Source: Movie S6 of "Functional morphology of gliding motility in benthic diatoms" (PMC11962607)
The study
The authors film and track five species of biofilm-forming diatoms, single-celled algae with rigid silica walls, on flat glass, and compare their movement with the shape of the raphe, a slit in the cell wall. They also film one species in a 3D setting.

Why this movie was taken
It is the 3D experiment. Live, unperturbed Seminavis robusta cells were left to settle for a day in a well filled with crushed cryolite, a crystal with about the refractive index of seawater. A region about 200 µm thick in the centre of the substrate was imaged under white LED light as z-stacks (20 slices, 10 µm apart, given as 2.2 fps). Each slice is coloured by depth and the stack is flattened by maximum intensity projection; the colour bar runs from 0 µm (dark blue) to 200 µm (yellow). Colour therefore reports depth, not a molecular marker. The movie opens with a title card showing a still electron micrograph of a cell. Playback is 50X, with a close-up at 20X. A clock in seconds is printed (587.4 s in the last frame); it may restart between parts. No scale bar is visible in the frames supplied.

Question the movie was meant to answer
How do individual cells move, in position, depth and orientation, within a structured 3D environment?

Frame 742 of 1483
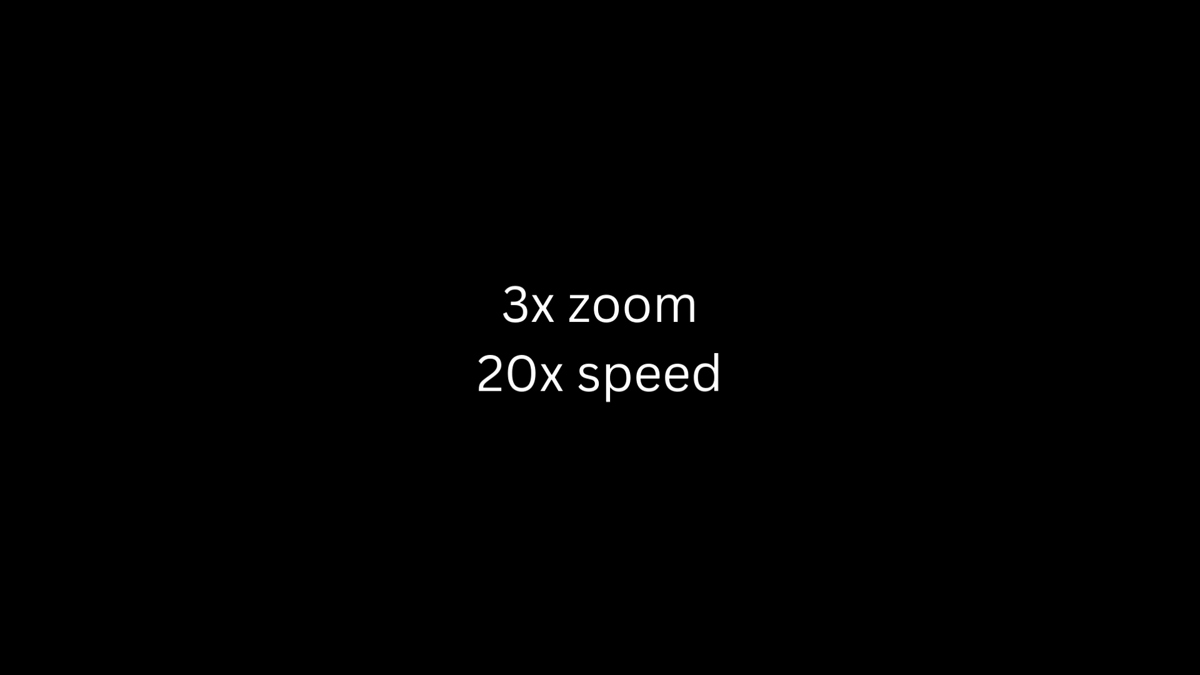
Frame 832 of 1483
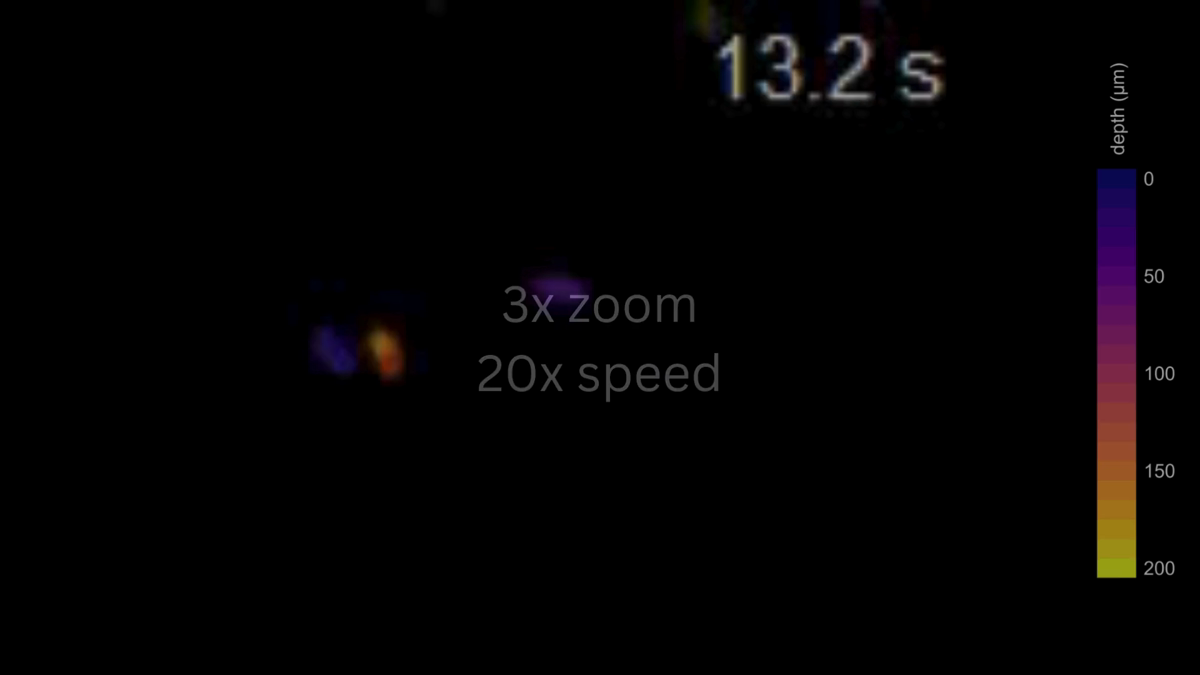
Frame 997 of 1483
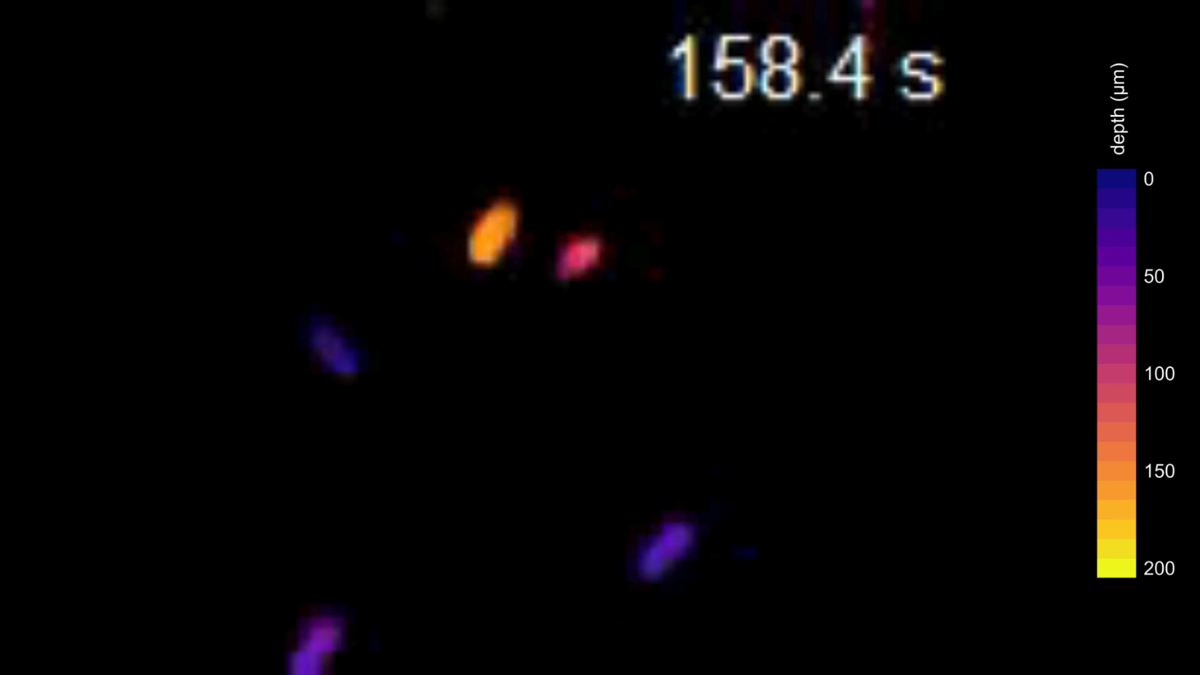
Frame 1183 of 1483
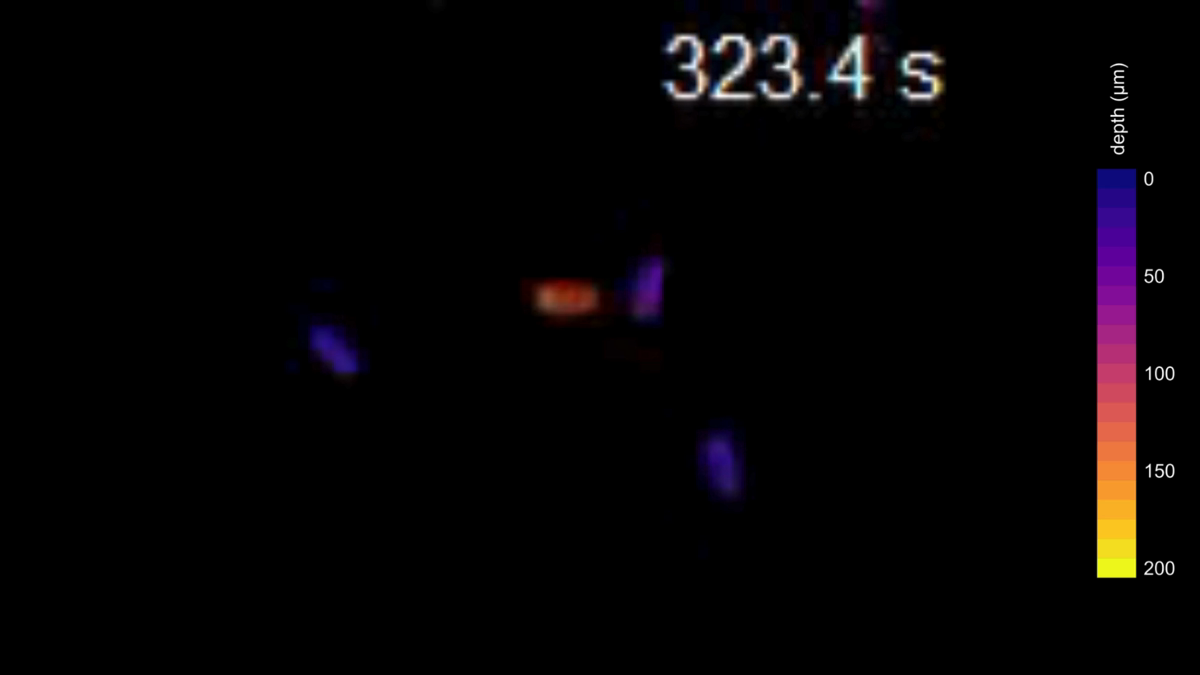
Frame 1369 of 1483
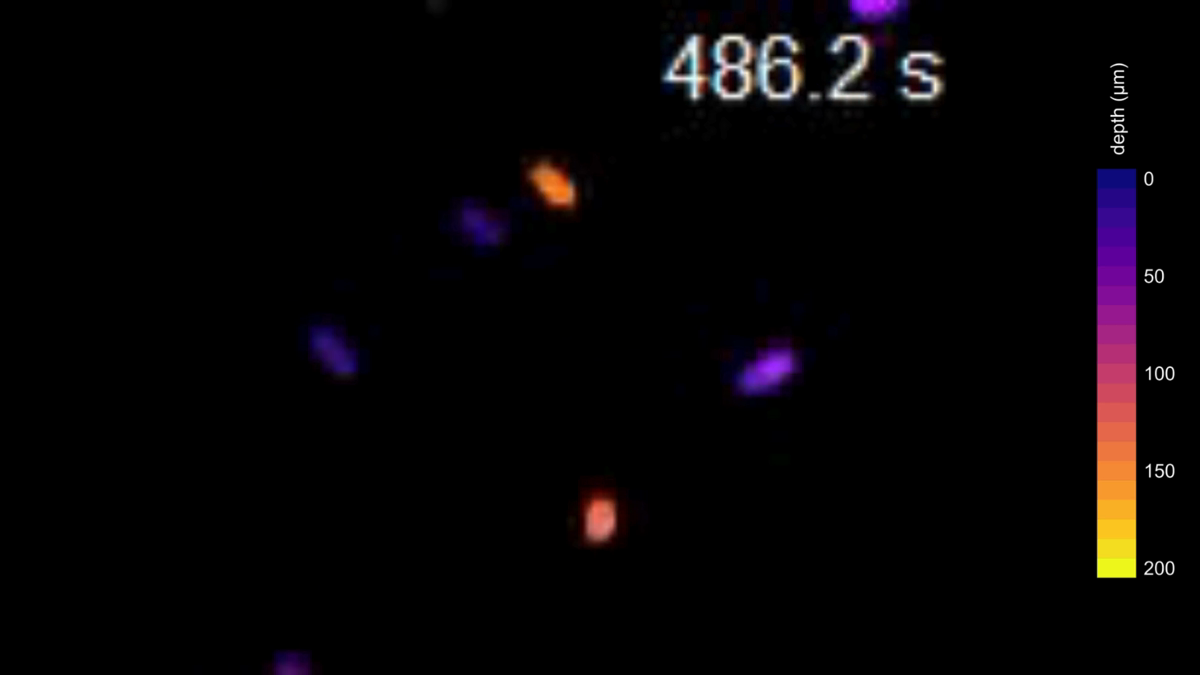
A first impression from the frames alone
Climbs and dives share one narrow column of pore space. Four large depth changes pass through roughly the same patch, about 45 by 35 µm in projection. They are the climb at 38-73 s, the dive at 132-189 s, the climb at 273-310 s and the rise from about 195 µm after 425 s. Both directions use it, and the cells are compact for part of each passage. Inference: a steep grain face or pore throat acts as a vertical route, so local geometry, not a directed response, may set where cells change level. Other depth changes occur elsewhere in the close-up, some identities are uncertain, and the region may have been chosen because it was active.

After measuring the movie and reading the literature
Diatom climbs and dives near one spot
Four depth changes of about 50 to 165 µm by gliding diatoms did pass near the same spot in a bed of clear crystals, but whether a crystal wall or gap guides them there is untested, and no climb or dive was seen at that spot in the remaining 12 minutes.

Diatoms glide only while touching something, so among crystal grains a change of depth should follow the surface a cell is on (established knowledge). The first reader saw four depth changes near one spot and proposed a steep face or pore throat used both ways. The key test, seeing the grains there, cannot be run: the crystals are invisible and no raw stack was supplied.

The depth changes are real, 4 of 4. Decoding colour to depth gives a climb from 152 to 40 µm, a dive from 22 to 188, a climb from 115 to 22 and a rise from 195 to 148. A resident cell stays at one shallow depth, so focus drift is not the cause. They were made by two to four cells: the first climber merged with a neighbour, so it may also be the diver.

They are grouped, but not in one narrow column. The most favourable 45 by 35 µm window holds 48 to 65% of each passage's vertical travel, and 4 of the 7 excursions of at least 40 µm are centred in it. The paths slope differently, the fourth lies deeper and at least 23 µm from the others, and no common plane fits better than randomly turned tracks (p=0.28).

Is this more than a busy place? Vertical travel there is 1.14 times occupancy and the shift test gives p=0.60. However, planting a threefold excess only brings that test to p=0.058, so it is weak. In the wide view the patch is in the top 4% for vertical rate before 590 s, p=0.061, and the best patch beside it reaches p=0.039. The numbers therefore lean slightly towards local steepness without establishing it.

The close-up is the first ten minutes of a region of the wide view. Later, the patch has 8 detections in 111 sampled frames, all shallow, against 54 in 81 frames before, 30 of them deep. Steady use is ruled out; an idle route is not.

The paper already reports travel of about 200 µm along and between grains, and Fig. 7B plots tracks that rise and fall. The SI text describes no further 3D figure. What is left as new is only the shared-route idea, which I judge about one in three or less. The cause, grain geometry or otherwise, is untested. Surface labelling of the same field with raw stacks would decide.

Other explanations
1) A fixed steep face or throat used both ways (~0.35). For: two climbs or rises plus another climb, and one dive, meet in one small window; passages 1 and 2, and 1 and 3, approach within 5 µm; local vertical rate is high. Moving tracks at the same xy share depth within 25 µm somewhat more than random pairs (0.40-0.47 versus 0.33-0.34 at lags 5-900 s), though part may be fragments of one cell's track, and it is 0.25 versus 0.34 beyond 900 s. Against: no common plane, opposite slopes, passage 4 lies apart, no use after 590 s. The last point is weak: only a few shallow cells entered the patch then, so a route without traffic would look the same.
2) Directed response to light or other cells (~0.03). Both directions occur here. Field-wide candidate events are 14 up, 13 down, but that list is low-recall and unvetted, so it is weak evidence.
3) Colour-projection or identity artefact making all four (~0.02). Depth passes through intermediate colours in steps followed every 2.6 s; a resident stays at 2-22 µm, against focus drift. Which cell is which between passages remains uncertain.

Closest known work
PMC11962607 (source, opened): nearest; same movie, reports large vertical travel along and between grains. Left as new: only the unproven idea of one spot used in both directions.
PMC11008860 (opened, keyword passages): vertical movement of benthic diatoms in transparent hydrogel. Differs: gel without grains; no shared routes in the passages read.
PMC7609051 (opened, keyword passages): cryolite and Nafion transparent soil for live microbes. Differs: bacteria and fungi, not gliding diatoms.
PMC12216474, PMC12783169 (not opened; abstract openings only): light-driven diatom migration.
One search for gliding organisms and grain surfaces returned nothing close.

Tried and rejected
Plane fit: p=0.28 for the three larger steep passages; on the longer track windows p=0.27 for three and 0.55 for four. Close-up shift test: not significant, and underpowered by planted control. Between-half correlation of patch rates: Spearman -0.25 over 37 overlapping patches, low power. Densest window of candidate large events: 3 in the first half (null 95th percentile 3), 2 in the second (null mean 2.2), list low-recall. First depth-sharing test (0.60 versus 0.30) was inflated by near-static cells and replaced by a moving-only one. Wide event 59 (190->0 µm) looks like an identity swap and was dropped. My first verdict of 'not supported' was narrowed to 'cannot tell' after the planted control.

